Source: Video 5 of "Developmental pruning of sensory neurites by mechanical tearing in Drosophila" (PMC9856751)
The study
The authors film class IV dendritic arborization (c4da) neurons, sensory neurons of the Drosophila body wall, in living animals at the start of metamorphosis. They ask how these neurons remodel their dendrites and whether movements of the surrounding tissue play a part. They compare controls with animals in which pupal ecdysis, a step in pupal body shaping, is disturbed.

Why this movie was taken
It is the control (heterozygous E74 DL-1/+) for tracking cell body position over the early pupal stage until ecdysis. One c4da neuron carries the membrane marker CD8::GFP under ppk-GAL4; the display is inverted, so GFP signal is dark on a light background. The red line is the traced path of the cell body; the whole path is already drawn in the first frame. A magenta circle, not explained in the caption, is on the cell body in the first frame. Single panel, one image every 5 min, about 0 to 11 h after puparium formation (printed clock 0 to 685 min). Spinning disk microscope, 25°C, focus readjusted every 1–2 h. No scale bar.

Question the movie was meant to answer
Does the cell body change position over this period, and if so when and by how much?

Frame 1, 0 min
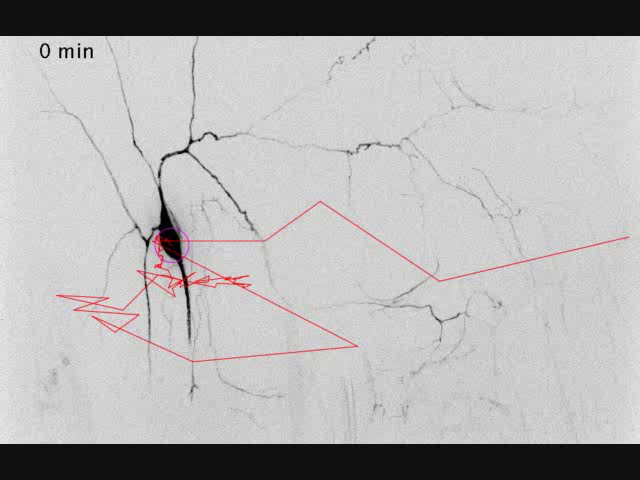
A class IV sensory neuron sits in the body wall at the start of metamorphosis, still carrying the branched arbor it used as a larval nociceptor. CD8::GFP marks its membrane: several stout primary dendrites leave the cell body and run out into finer, sparser branches still in continuity with it. I see no clear break near the cell body. Some branches look knobbly or locally thickened, which could be early remodelling, but one frame cannot show that. The thick process tapering away from the cell body could be the axon or a dendrite leaving the focal plane.

In other work, these dendrites lie against the basal side of the epidermis, in contact with its extracellular matrix. Ecdysone triggers dendrite pruning: branches thin and sever near the cell body, then fragment and are cleared, while soma and axon survive. The same hormone drives body shaping, ending in the muscle contractions of pupal ecdysis. E74 is an ecdysone-induced transcription factor; this heterozygote retains one working copy.

The experiment uses the cell body as a marker of tissue movement that might pull on dendrites. Its precomputed track combines a tight knot at the cell body with long excursions, so displacement will probably be uneven over time, but nothing has moved yet.

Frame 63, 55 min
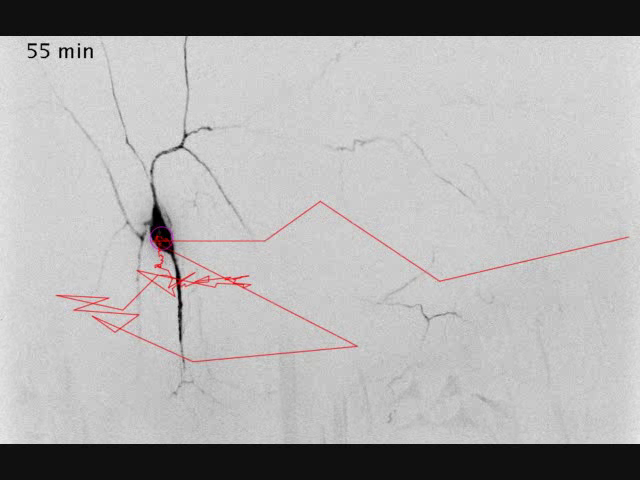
The cell body stays almost in place during this first hour, shifting by about half its own width in small steps. Neighbouring branches shift with it, so the tissue, or the whole animal in the field, is probably moving slightly rather than the neuron migrating. This fits the tight knot in the track; no large excursion has begun.

The arbor changes more. Its fine distal branches fade, and so does a longer dendrite that runs from the flank beside the thick process, losing its far end first; the roots of the primary dendrites stay attached to the cell body. Ecdysone-triggered remodelling could be starting at the ends, but severing near the soma usually comes hours later. A focal plane drifting deeper could equally hide these superficial branches, and the saturated soma cannot serve as a brightness reference. The kinked primary branch beside the soma looks smoother and straighter, perhaps because tissue tension has changed.

The thick process becomes visible progressively further from the soma while a thin fork near its end fades. The fork is therefore probably a separate superficial dendrite overlying it, and the process probably the axon, which in other control neurons of this study also leaves opposite the dendrites.

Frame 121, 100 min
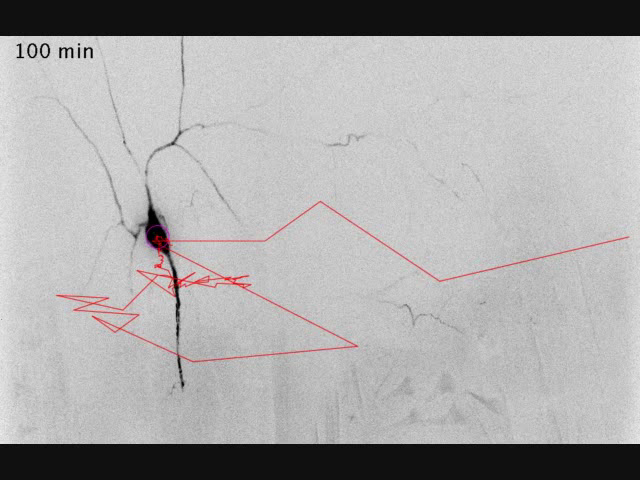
The cell body still holds its place to within a fraction of its own width. It drifts slightly back and forth with its branches, with no sustained direction, so the tissue carries the neuron passively and the large displacement has yet to start.

The arbor keeps remodelling without visible severing at the soma. The curved primary dendrite and its side branch look thinner and smoother, the remote fine branches continue to fade, and the flank dendrite running beside the thick process is now visible only near its root. This fits early ecdysone-driven thinning and loss of dendrite ends. But a neighbouring primary dendrite becomes clearer, so part of this is probably a change in focal depth, not pruning or uniform bleaching.

The thick process becomes strongly marked progressively further from the soma, with an uneven, beaded texture, and its end now runs past the small fork, which nearly disappears. A deeper process coming into focus as superficial twigs leave it explains both changes better than membrane withdrawing from the fork. That supports an axon diving toward its nerve, with the fork belonging to a separate dendrite.

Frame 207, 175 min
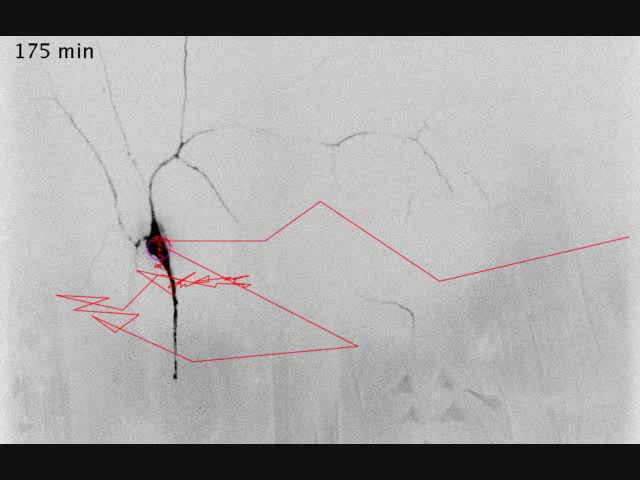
The cell body now begins a slow, sustained drift toward its thick process, about half its own width, mostly before 150 min, after which it pauses. The neighbouring primary dendrites' roots and nearest branch point move with it, but a side branch's far end barely moves. This is therefore not purely a shift of the whole animal; probably the local tissue is deforming, though traction within the neuron is also possible. The large excursion still lies ahead.

The thick process's visible end shifts back toward the soma in small steps between about 120 and 145 min, by roughly half a cell width. With the soma advancing, its visible length falls by about one cell width. Retraction is possible, but a process sinking out of focus is as likely.

Remote dendrites lose their kinks and run as smooth curves, consistent with tension taking up slack. The long branch that leaves nearest the soma's apex grows thin and finely beaded by 175 min, perhaps early thinning before severing, but I see no clear break, and focus could contribute.

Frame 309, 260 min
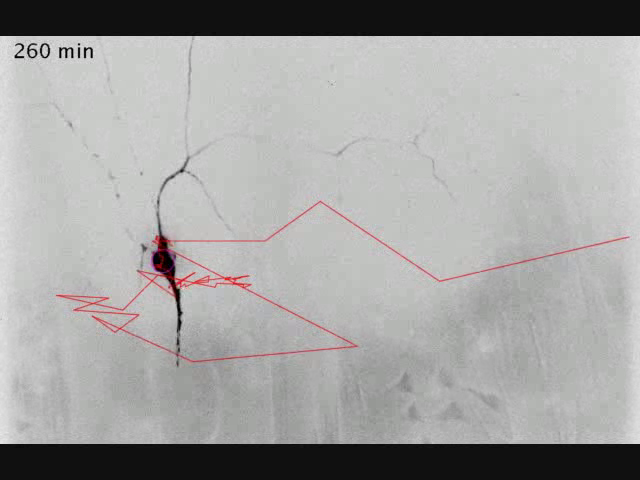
The neuron now begins to shed dendrites, selectively. The long branch nearest the soma's apex goes first, breaking into separated beads from about 200 min. The primary dendrite on the outer flank, faint near the soma, fades from about 215 min and by 260 min is also a row of beads. The link between its short stump and the cell body becomes too faint to follow. This pattern fits ecdysone-driven severing and fragmentation, as in other class IV neurons. Focus could hide a thin bridge but would hardly create rows of beads. The opposite primary dendrite remains attached, though its side branches thin.

The cell body drifts on toward its thick process by roughly another half-width, mainly around 200–215 min and again late. The attached dendrite's branch point travels equally far, but more remote branches progressively less, and the beads barely shift, so local tissue deformation still fits. This slow drift could add tension, but cannot be shown to cause the breaks. The thick process's end fades, becomes beaded and appears shorter, through withdrawal or tilting out of focus.

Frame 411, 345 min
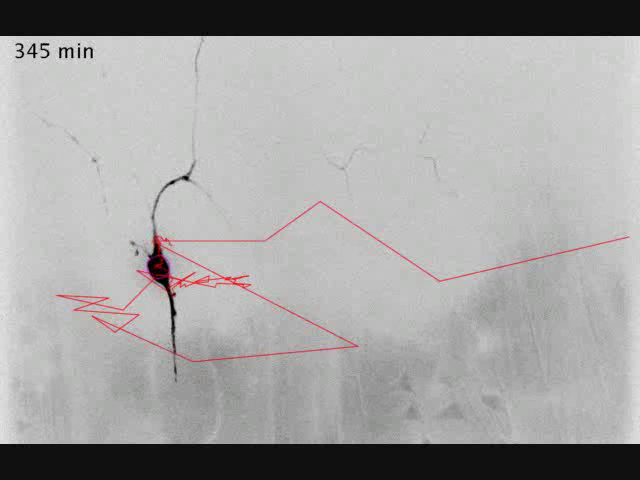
The neuron continues to prune its arbor without being visibly stretched. The long side branch of its surviving primary dendrite fades just beyond the branch point between about 300 and 330 min; by 345 min its remote fork and a farther twig remain with no visible link to the neuron. That fits ecdysone-driven severing, although focus could hide a thin bridge. The primary dendrite itself stays attached. On the outer flank, the beaded remnants become fewer, consistent with clearance. A faint connection can still be followed from the cell body to the flank stump around 300–310 min, but by about 335 min the stump has condensed into two or three dense blobs.

The cell body drifts only about another third of its width. The branch point and remote fork shift the same way at least as far, while the farther twig barely moves, so local tissue deformation still fits. The attached dendrite bows more, arguing against strong tension there. The thick process's visible end recovers length, making earlier withdrawal less likely than changing focus or tilt. The large excursion has not begun.

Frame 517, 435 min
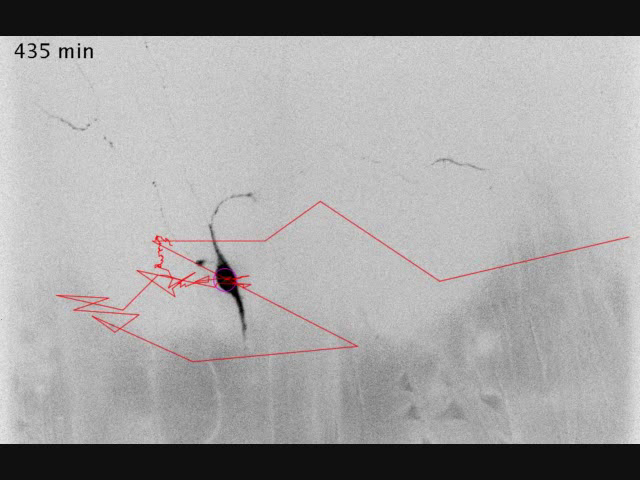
The body wall now carries the neuron into a new phase of movement, in jolts rather than a smooth slide. Between 345 and 360 min the cell body moves one width toward its thick process. At 375 min it jumps one and a half widths and mostly falls back by 380. It then works sideways with reversals, notably at 420 min, to end about three and a half widths from its 345-min position. Attached dendrite and nearby remnants keep pace, while background structures stay still, so tissue probably slides inside the puparium rather than the neuron migrating. Muscle twitches are a plausible cause, since random muscle activity is known to begin about 3 h before pupal ecdysis (PMC8331185), but no contraction is visible here.

The last primary dendrite's distal branch, a faint continuous line at 345 min, shortens to a stub by 370 and is gone by 390. Its loss thus overlaps the first jolts, one of which moves the soma away from it; mechanical strain could have helped, but branches already beaded earlier show that pruning does not depend on this movement. The remaining shaft ends in a dense tip and then thins. The thick process fades and looks shorter after 400 min, through tilt or defocus as likely as withdrawal.

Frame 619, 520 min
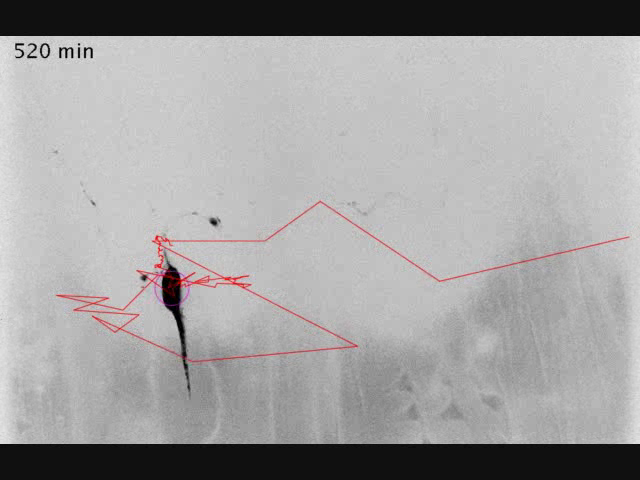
The body wall keeps shunting the neuron back and forth, and the strokes grow. The cell body gains about another width by 440 min, wavers within one width of there until 495 min, then reverses: it falls back more than a width by 500, leaps about four widths within the five minutes to 510, overshooting, and rebounds two widths by 515. By 520 min the earlier sideways shift is largely undone. At 510 min the thick process is recorded as a stack of displaced copies, so the tissue was moving while that one image was taken. Background structures stay still, so the body wall is sliding inside the puparium. Repeated muscle contractions could do this.

The last primary dendrite thins almost to breaking. From about 460 min its shaft is a spike at the soma, then a row of faint beads leading to the dense tip, which is a compact round body by 510. At 520 min the spike and the beaded arc can barely be joined, so I cannot say it is severed. The round body could be condensing debris or membrane being engulfed. The flank stump's link to the soma comes and goes.

The unbranched thick process persists, as expected of an axon. Its lengthening by 520 min, alongside a sharper soma, suggests refocusing, not growth.

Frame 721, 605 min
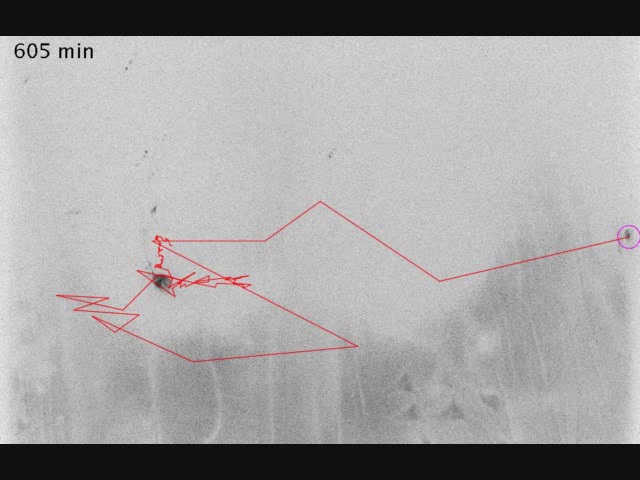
The body wall now swings the neuron much farther and faster, probably the onset of pupal ecdysis. The cell body jumps at least five of its widths sideways between 535 and 545 min, oscillates by two to three and a half widths until 560, then makes strokes of nearly nine widths (575–580) and twelve (580–585). At 565 and 570 min it appears as multiple displaced copies within one image, so these are rapid back-and-forth strokes, not slow drift. Background structures stay fixed, so tissue is sliding inside the puparium, probably driven by muscle contractions. The soma alternates between dim and saturated, so it also moves in depth.

The last dendrite's beaded arc still joins soma to dense body at 535 min; at 540 only a short spike remains, with the body apart from it. The final break could have come with the first large jump, though defocus prevents proof.

The soma keeps its thick axon-like process through 580 min. At 585 the tracked cell is rounder, with a small nub and thin processes at both ends, one about eight widths long and beaded. It is out of view at 590 and back at 595 and 600, with the same nub and a dot beside it. This may be the same neuron turned or refocused, but the match is less certain. By 605 min it has almost left the field, and a dim, pale-centred soma, perhaps a neighbour, appears far from it.

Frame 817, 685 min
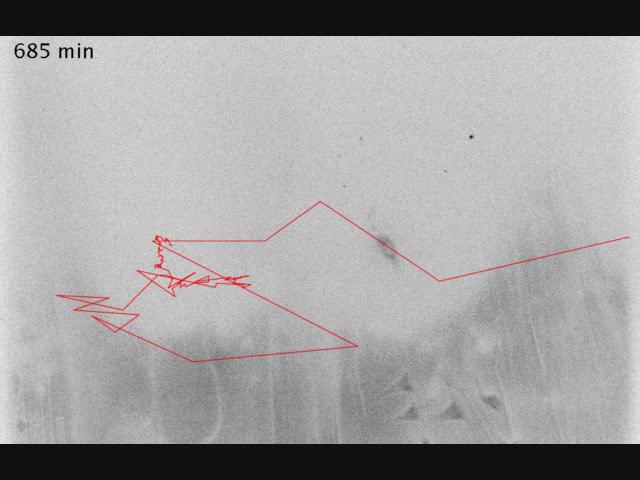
The body wall makes its last large swings and then comes to rest, as expected if the main movements of pupal ecdysis are ending. At 610 min the dim soma is smeared into a row of copies about five cell widths long within one image, so the tissue is still moving fast. That soma, or one like it, then lies about fourteen widths from its 605-min position at 615, and eleven widths away again at 620. From 625 min steps shrink to a few widths, and after 655 min it holds within one width to 685, fading and returning as depth or focus changes. The background stays still, so the tissue is sliding.

The soma that comes to rest is probably not the tracked neuron. At 620 min two cell bodies are in view: an intensely labelled one at the edge of the field, where the trace ended, with the nub and nearby dot the tracked cell carried at 595–600, and the dim one about twenty-one widths away. The dim one is probably a neighbour carried into the field, and it most resembles the soma seen afterwards.

That resting soma has no evident arbor. One thin process leads from it at 640–655 min, perhaps a surviving axon, among scattered specks that may be dendrite debris. This fits a class IV neuron that has pruned and survived, but it cannot show the fate of the tracked one.

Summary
The body wall carries this class IV neuron passively while the neuron, probably under ecdysone control, prunes its larval dendrites but keeps its cell body and a thick process that is probably its axon. Over 0–175 min the CD8::GFP-marked fine branches and a flank dendrite fade, partly perhaps because focus moves deeper. The branch nearest the soma's apex breaks into beads from about 200 min and the outer-flank dendrite by 260 min. The last primary dendrite loses its distal branch between 345 and 390 min, thins to beads, and is still bridged at 535 min; at 540 only a spike remains at the soma.

Meanwhile the tissue drifts slowly until about 345 min, moves in small jolts with reversals from 345–375 min, slides sideways and back between 400 and 520 min, then swings much further from about 540 min, probably at pupal ecdysis. Background structures stay fixed, so the animal probably shifts inside its puparium. By 605 min the tracked cell has all but left the field. The soma that comes to rest after 655 min is probably a neighbour, since two cell bodies are in view at 620 min.

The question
Yes, the cell body changes position, by little at first and then by a lot. It is nearly still to 100 min, then drifts; by 345 min it lies about one and a half of its widths from its start. It shifts about three and a half widths sideways by 435 min, peaks near 440–485, and returns by 520 min, with a four-width leap at 505–510, so the 520-min frame alone hides the excursion. Steps then reach five widths (535–545 min), nearly nine (575–580) and, if the cell is the same, twelve (580–585). The cell is recognisable by its axon-like process to 580 min; from 585 it is less certain, and it leaves the field at 605. Without a scale bar, distances are relative. Multiple copies of the cell within single images show movement much faster than one step per 5 min, so step sizes and path length are minimum estimates. No ecdysis landmark is visible, so assigning the late swings to ecdysis relies on timing. In the study's movie of one E74 mutant, the largest single step is only about three cell widths, which fits, but each movie is one neuron.

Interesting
1. Dendrites are lost hours apart: two are beaded by 260 min, the last is still bridged at 535 min. Severing may be controlled branch by branch, perhaps through local calcium or microtubule loss. The first breaks precede the jolts, but the last dendrite's distal loss (345–390 min) and final break (535–540 min) coincide with tissue jumps, so strain may finish thinned branches. Confidence is moderate, because focus hid links more than once. Z-stacks with calcium and microtubule reporters in many neurons, with and without muscle silencing, would test it.

2. A dense, round body stands at the remote end of the last dendrite by 510 min, at a tip already dense by 390 and still joined to the soma at 535 min. It could be membrane condensing near the old branch point, or dendrite being engulfed before full severing; epidermal cells are reported to be the main phagocytes of these dendrites (PMC11267989). Confidence is low. Labelled phagocytes with a pH-sensitive membrane marker, or blocking engulfment with draper mutants, would separate these.

3. Jolts start near 345–375 min, about three hours before the largest swings. In other work random muscle activity begins about 3 h before pupal ecdysis, though it gives small twitches (PMC8331185); air-bubble displacement is another candidate. The motion is fairly certain, its cause unknown. Faster imaging with muscle calcium reporters and brightfield, or silencing motor neurons, would test it.

